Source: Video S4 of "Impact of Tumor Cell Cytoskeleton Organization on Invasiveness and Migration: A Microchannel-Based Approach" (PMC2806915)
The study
The authors film human pancreatic cancer cells (Panc-1) on flat surfaces, in narrow microchannels and on adhesive lines, with or without the lipid sphingosylphosphorylcholine (SPC), to test how the surroundings and the keratin cytoskeleton relate to migration.

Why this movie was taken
The lines restrict cells to one direction without channel walls, as a comparison with the channels. Cells are on 7 µm wide lines of fibronectin, microcontact printed on an ultra-low attachment culture dish. The view is a single phase-contrast panel in grey, with no fluorescent marker shown. Whether these cells received SPC is not stated. The methods give one image every 4 min. The label gives 6 h 36 min in total (the caption says 6:34 h), played at 3000x real time, with an h:min clock at top left. A text card covers part of the field at the start. Scale bar 50 µm.

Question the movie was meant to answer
How do Panc-1 cells move on a narrow adhesive line, and what happens to their shape and length over time?

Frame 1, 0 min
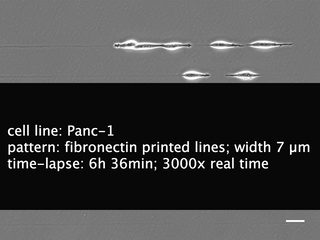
Panc-1 cells, a human pancreatic cancer line of epithelial origin, are confined here to one dimension by chemistry rather than by walls. Integrins can grip the printed fibronectin, while the ultra-low attachment surface around it offers almost no hold, so adhesions should form only along the 7 µm strips. In crawling cells generally, actin polymerisation pushes the front out, new adhesions anchor it, and actomyosin contraction pulls the body and rear along; keratin filaments and microtubules help set how far the cell deforms. On a line, the front and rear can only lie at opposite ends, so the movie tests whether a cell commits to one direction, reverses, or stretches when its ends pull apart.

The cells have already attached and polarised along the lines. Single cells span roughly 75 to 120 µm, each with a thick body around the probable nuclear region, bright-edged in phase contrast because it stands tall, and tapering into thin processes. Several are lopsided, with one long process and a blunt opposite end, but a still frame cannot say whether that process is a leading protrusion or a trailing tail. On the upper line, two or three cells touch in a chain about 210 µm long, while bare fibronectin lies open beyond it.

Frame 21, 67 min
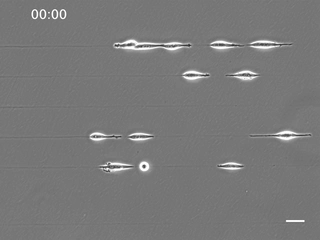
No biological time has passed: the clock still reads 00:00, and every cell visible before is unchanged, so this is the same starting state with the text card gone. It says nothing yet about movement.

The full population shows that one adhesive width permits very different extensions, widening the earlier 75 to 120 µm range to roughly 70 to 165 µm. The longest cell holds thin processes out on both sides of a tall central body, probably because adhesions at both ends resist contraction; a compact spindle on the line below spans only about 70 µm. Whether these are fixed differences or phases of a stretch-and-retract cycle remains open.

Another cell has irregular, bleb-like or ruffled projections at one end that spill beyond the line, plausibly membrane that finds no lasting hold there. Its round neighbour has little visible spreading and could be mitotic, newly settled or dying.

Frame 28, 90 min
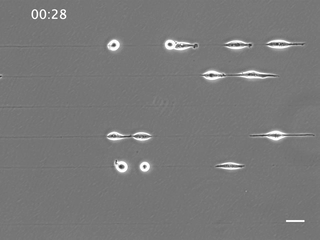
The lopsided cells now show their direction: the thin process leads and the blunt end trails. Four of them move their bodies about 40 to 55 µm toward it in 28 min by the clock, roughly 1.5 to 2 µm/min, probably by gripping fibronectin in front while actomyosin hauls the body and releases the rear. Three of these shorten, so the rear gains on the front. Two of the four touch a neighbour by about 00:20: the fourth-line neighbour becomes more compact without retreating, while the second-line follower meets the rear process of the cell ahead and stays joined to it.

Elsewhere, length and travel separate. That leading second-line cell keeps its rear in place while its front advances about 50 µm, stretching it to roughly 140 µm. The longest cell shifts its body about 30 µm between nearly fixed ends.

The chain proves to be three cells. It breaks between 00:16 and 00:20; the left and middle cells recoil apart and round up, suggesting stored tension and a sudden loss of adhesion or contact. The bottom cell's ruffled end was evidently collapsing: it withdraws and the cell rounds up.

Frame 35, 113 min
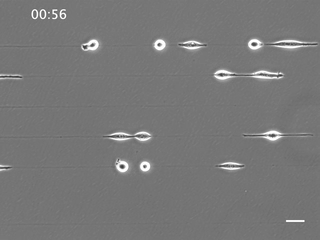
Rounding proves not to stop migration. The left cell from the broken chain stays rounded yet travels about 55 µm outward, near 2 µm/min, behind a bleb-like or ruffled front. Another upper-line cell also shortens and rounds while advancing about 50 µm toward its neighbour. A short adhesive front is therefore probably enough to pull a cell, weakening the idea that travel needs a long leading process.

The remaining chain pair parts between 00:40 and 00:48: the left cell, which had just put out a process on its free side, moves away and rounds, while its partner re-spreads to about 80 µm. On the fourth line, the arriving cell closes on its neighbour, then grows a new process from its former rear, plausibly contact-triggered repolarisation.

Stretching continues elsewhere. The rightmost upper cell advances its front while its rear holds, reaching about 140 µm, and the longest cell approaches 190 µm with little body travel. The leading second-line cell's front stalls and ruffles from 00:48 as its body catches up, possibly losing grip.

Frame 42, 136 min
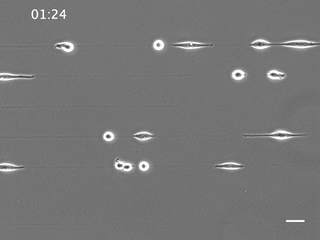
The bottom cell that rounded earlier now divides: it elongates by 01:04, pinches into two lobes by 01:08, and remains as two small bodies side by side along the line. Its earlier withdrawal, which I called a collapse, was therefore probably mitotic rounding. Its round neighbour is unchanged.

Migrating pairs again separate and shorten. On the second line, contact breaks between 01:00 and 01:04. The follower rounds while its body advances about 45 µm; the leader's rear slides forward beneath a stalled, ruffled front, leaving it about 50 µm long. On the fourth line, the arriving cell detaches by 01:00 and its body moves back about 30 µm, supporting contact-triggered reversal, but it then rounds and stops. Repolarisation alone evidently doesn't guarantee sustained traction.

The outward cell on the upper line still covers about 70 µm, near 2.5 µm/min, while staying short. Rounding is also reversible: the advancing upper-line cell re-spreads toward its neighbour. The longest cell shortens to about 170 µm as one end retracts toward its body, so its length does fluctuate.

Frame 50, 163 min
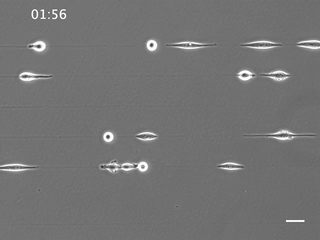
The second-line cell arriving from the field edge shows how its anchored rear limits the front. The front slows from about 1.5 to 0.5 µm/min by 01:44. The rear then comes into view by 01:52, having moved at least 35 µm in 8 min, while the front jumps ahead at over 2 µm/min. Tension probably built against old rear adhesions until they gave way, freeing the body, now a drop shape with its process leading.

The daughters re-spread in opposite directions along the line. The outer one sends its tip about 40 µm outward with ruffles; the other reaches the still-round cell, which does not respond.

On the second line, the former leader loses its ruffled front and extends a new process toward its follower, lengthening to about 80 µm with little body travel. The upper-right pair separates between 01:44 and 01:52, but unlike the earlier pairs the cell left behind stays spread, at about 110 µm. The longest cell regrows to about 190 µm, again from one end, with the other fixed.

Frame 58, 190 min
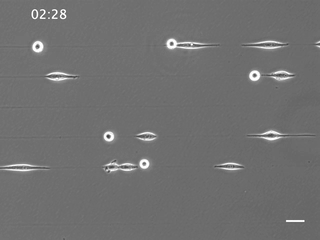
Complete rounding now separates from migration. The outward upper-line cell retracts its short process between 02:00 and 02:12, passes through an irregular, bleb-like shape and stops as a smooth sphere. The second-line follower also rounds by 02:08 and stalls beside its neighbour's process. A short front can evidently pull a cell, but losing it ends travel; lost adhesion or mitotic entry could explain the rounding. The round cell farther along the upper line jumps about 50 µm after 02:16, ending against its spread neighbour. Its last step, near 7 µm/min with no visible process, suggests passive drift or a tether rather than crawling. Drift is plausible because a free-floating pair of spheres crosses the field the same way around 02:00 to 02:04, so the medium is probably moving.

On the second line, the entering cell's front advances steadily, near 2.2 µm/min. Its rear first catches up, shortening it to about 70 µm by 02:16, then slows, letting it stretch back to about 90 µm. This supports a stretch-and-release cycle set by rear adhesion. The longest cell instead moves its body about 35 µm back, away from the end it had approached by 01:44, while both ends stay nearly fixed.

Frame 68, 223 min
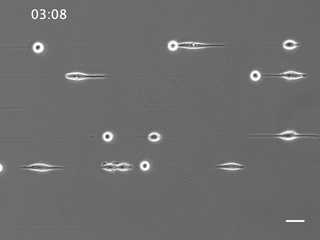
Rear release now stands out as the fast step in the stretch-and-release cycle. The second-line cell first pushes its rear about 15 µm backward, holds it there, and advances its front near 2 µm/min, stretching to about 160 µm. Between 03:00 and 03:08 the rear snaps forward some 65 µm, most of it within 4 min, while the front keeps its pace, so earlier evidence that the rear limits the front doesn't hold for every cycle. Tension stored in the stretched cell, probably elastic and actomyosin-driven, likely powers the recoil. Breast cancer cells on fibronectin lanes also show a state in which the rear oscillates while the front moves almost steadily (PMC11062138).

The upper-right cell does the same, shortening from about 140 to 75 µm between 02:48 and 02:56, but then nearly rounds. On the bottom line, the cell near the field edge also releases its rear, advances, then regrows a rear process by 03:08.

The longest cell's body turns round again and moves about 45 µm back the other way between nearly fixed ends. After turns near 00:56, 01:44 and 02:28 it looks like a body swinging between two anchored ends whose pull alternates, rather than a migrating cell. The fourth-line cell rounds after 03:00, and the earlier-rounded upper-line cell and second-line follower remain undivided nearly an hour on, leaving mitosis unproven.

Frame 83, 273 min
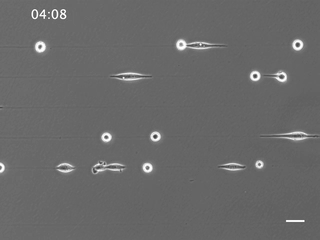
Migration on the line can persist through a full change of length. The second-line cell's body covers about 140 µm in 60 min, averaging 2.3 µm/min. Until 03:48 its rear closes at about 3 µm/min, compressing it from 110 to 60 µm while the front slows to near 1.2 µm/min. From about 03:32 the front speeds up to some 2.7 µm/min, roughly 20 min before the rear stops and extends slightly backward, restoring about 115 µm. Renewed protrusion therefore precedes renewed rear grip. This rear closes gradually, so release needn't be a snap. On the bottom line, by contrast, the cell near the field edge releases its rear about 60 µm between 03:36 and 03:48, its front barely moving.

The former second-line leader shows detachment from the opposite end. After 03:48 its free-side tip lets go, and its rounding body moves about 50 µm toward the process still anchored beside its neighbour, probably drawn by tension.

The upper-line round cell follows its spread neighbour's retreating rear by about 20 µm. A tether would explain this, but loose round cells float across the field in the same direction between 03:36 and 04:04, so flow pressing it against the neighbour could do so too. The upper-right cell is now fully round. The outward upper-line cell and second-line follower have stayed round and undivided for nearly two hours, making ordinary mitosis less likely than lasting adhesion loss.

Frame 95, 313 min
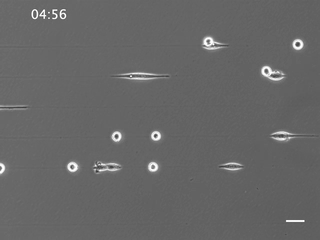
Rounded cells now behave as weakly held bodies, supporting lasting adhesion loss for some. The outward upper-line cell, round for nearly two and a half hours, shifts about 25 to 30 µm along its line by 04:36, lies clear of the line far from its old place at 04:44 if the sphere seen there is the same cell, and is gone by 04:48. A round fourth-line cell shifts about 15 to 20 µm the same way at about the same time, and the floating sphere's path matches that of loose cells seen earlier, so medium flow probably moves cells that have little hold. The other upper-line round cell follows its spread neighbour's retracting rear about 70 µm and ends against or on its body, and the second-line follower moves about 30 µm toward its neighbour as the latter's process shortens. Both fit passive towing, but both also move with the drift. The process's owner re-spreads by 04:24. The bottom-line cell near the edge rounds by then.

Spread cells still cycle through length. The second-line cell's rear holds while its front advances about 45 µm by 04:40, then nearly stalls, leaving it about 160 µm long. The longest cell's body reverses once more, shifting about 40 µm toward an end retracting some 27 µm. On the third line, an entering cell shows at least 75 µm of thin leading process before its body appears.

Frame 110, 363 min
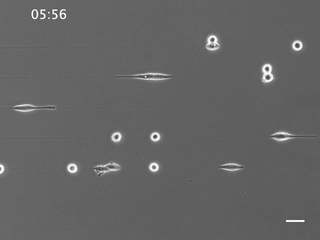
Loss of line adhesion is spreading through the right-hand pairs, while contacts between their cells persist. The former second-line leader rounds by 05:16, puts out a bleb-like protrusion off the line, and shifts about 25 µm until the two spheres lie across the strip instead of along it. Cell-cell adhesion probably now holds this pair more firmly than fibronectin does; in both pairs the passenger lies off the same side of its line, the side toward which loose cells drifted earlier, so flow may set the orientation. On the upper line, the spread partner draws in both ends, its longer process most, and shortens from about 70 to 40 µm with the round cell still attached. Passengers may strain its adhesions, although isolated cells round too.

The third-line cell still migrates. Its front advances about 75 µm in the hour, and from 05:28 its body moves faster, near 1.7 against 1.1 µm/min; the fully visible cell spans about 115 µm. The travelling second-line cell shifts its body some 35 µm between nearly stationary ends, so forward body movement does not require prompt rear release. The fourth-line long cell and bottom spindle barely move.

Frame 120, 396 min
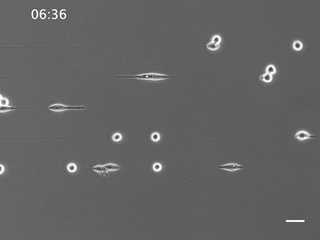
Rear and front now run together in the third-line cell, so steady migration needs no stretch-and-snap cycle. It shortens from about 115 to 100 µm by 06:12, then roughly keeps that length. Its rear moves at about 2.4 µm/min and its front at 2.0 on average, covering about 95 and 80 µm. Adhesion turnover at the rear probably matches new grip in front.

The fourth-line long cell shows the snap itself: between 06:32 and 06:36, a single 4 min step, its rear springs about 60 µm, at least 15 µm/min, while the opposite process barely moves, halving its length to about 60 µm. Stored tension probably drove this once the rear adhesions failed.

A new third-line cell creeps in near 1 µm/min with a round cell attached, weakening my idea that passengers cost a carrier its adhesion. The right-hand pairs stay compact and only pivot, with blebs persisting on one; the upper carrier remains a short oval rather than a sphere. On the bottom line, the two daughters still lie in contact, ruffled and together only about 70 µm long, five and a half hours after dividing. The second-line traveller stalls at about 140 µm or less. The isolated round cells neither divide nor re-spread, consistent with lasting adhesion loss.

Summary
Panc-1 cells crawl along printed fibronectin because their adhesions are largely confined to the strip; the force of actomyosin against these adhesions probably sets both travel and length. By 00:28, lopsided cells move toward their thin process, and the initial chain has broken and recoiled. Rounded cells can still advance behind a short, bleb-like front until about 02:00, or re-spread. One cell divides at 01:04–01:08; its daughters partly re-spread but stay in contact to the end.

The second-line traveller stretches to about 160 µm, then its rear springs forward 65 µm at 03:00–03:08. Its rear later closes gradually (until 03:48), and finally it stalls. The fourth-line cell swings its body back and forth by about 35–70 µm, turning near 00:56, 01:44, 02:28, 04:00 and 05:10, mostly between held ends, until one end snaps inward at 06:32–06:36. The last-hour third-line traveller instead moves front and rear together.

Meanwhile many cells lose their spread shape. By 06:36 more than half are round; some remain against neighbours, and one had apparently left its line by 04:44.

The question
The movie answers partly. Panc-1 cells move along the line in one dimension, typically at 1.5–2.5 µm/min, but intermittently: they advance, stall, reverse after contact or round up. Spread cells range from about 50 to 190 µm, lengthening when the front outruns a held rear and shortening when an end retracts. The second-line cell shows this at 02:28–04:08, the third-line cell the steadier mode after 05:28. Breast cancer cells on fibronectin lanes likewise switch between steady-length, rear-oscillating and spread states (PMC11062138). The bottom spindle hardly moves or changes length. The 00:56 and 06:36 frames show increased rounding. The movie cannot show what keratin or SPC contributes, or compare lines with channels. Forces and adhesions are inferred, and few cells were followed.

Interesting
Rounding accumulates, from about a third of visible cells at 00:56 to more than half at 06:36, mostly without division. Adhesion on so narrow a strip may be precarious, but light damage, dying cells or fibronectin loss could also explain it. In the study's 16 h film of Panc-1 beside wider channels, many cells on the flat surface are still spread at the end, so general rounding is not inevitable, though conditions may differ. The trend is clear, the cause uncertain. Wider lines, lower light exposure, viability dyes and labelled fibronectin would separate these.

Rounded cells stay against neighbours, move with them, and end beside them across the strip (04:48–06:36). Cell-cell contacts may outlast matrix adhesion. But most of their shifts after 02:16 go one way, the way loose cells float past (02:00–02:04, 03:36–04:04), so medium flow on weakly held cells may do the moving. I am fairly confident of the contact, less of towing. Tracer beads or reversed flow would test drift; E- or N-cadherin imaging, calcium removal or knockdown would test adhesion.

Rear release may be sudden (03:00–03:08, 06:32–06:36) or gradual (until 03:48, after 05:28), with both modes in one cell. Adhesion turnover may decide between them. The modes are visible; the mechanism is a guess. Traction force microscopy with paxillin and keratin reporters, plus myosin inhibition, would test it.

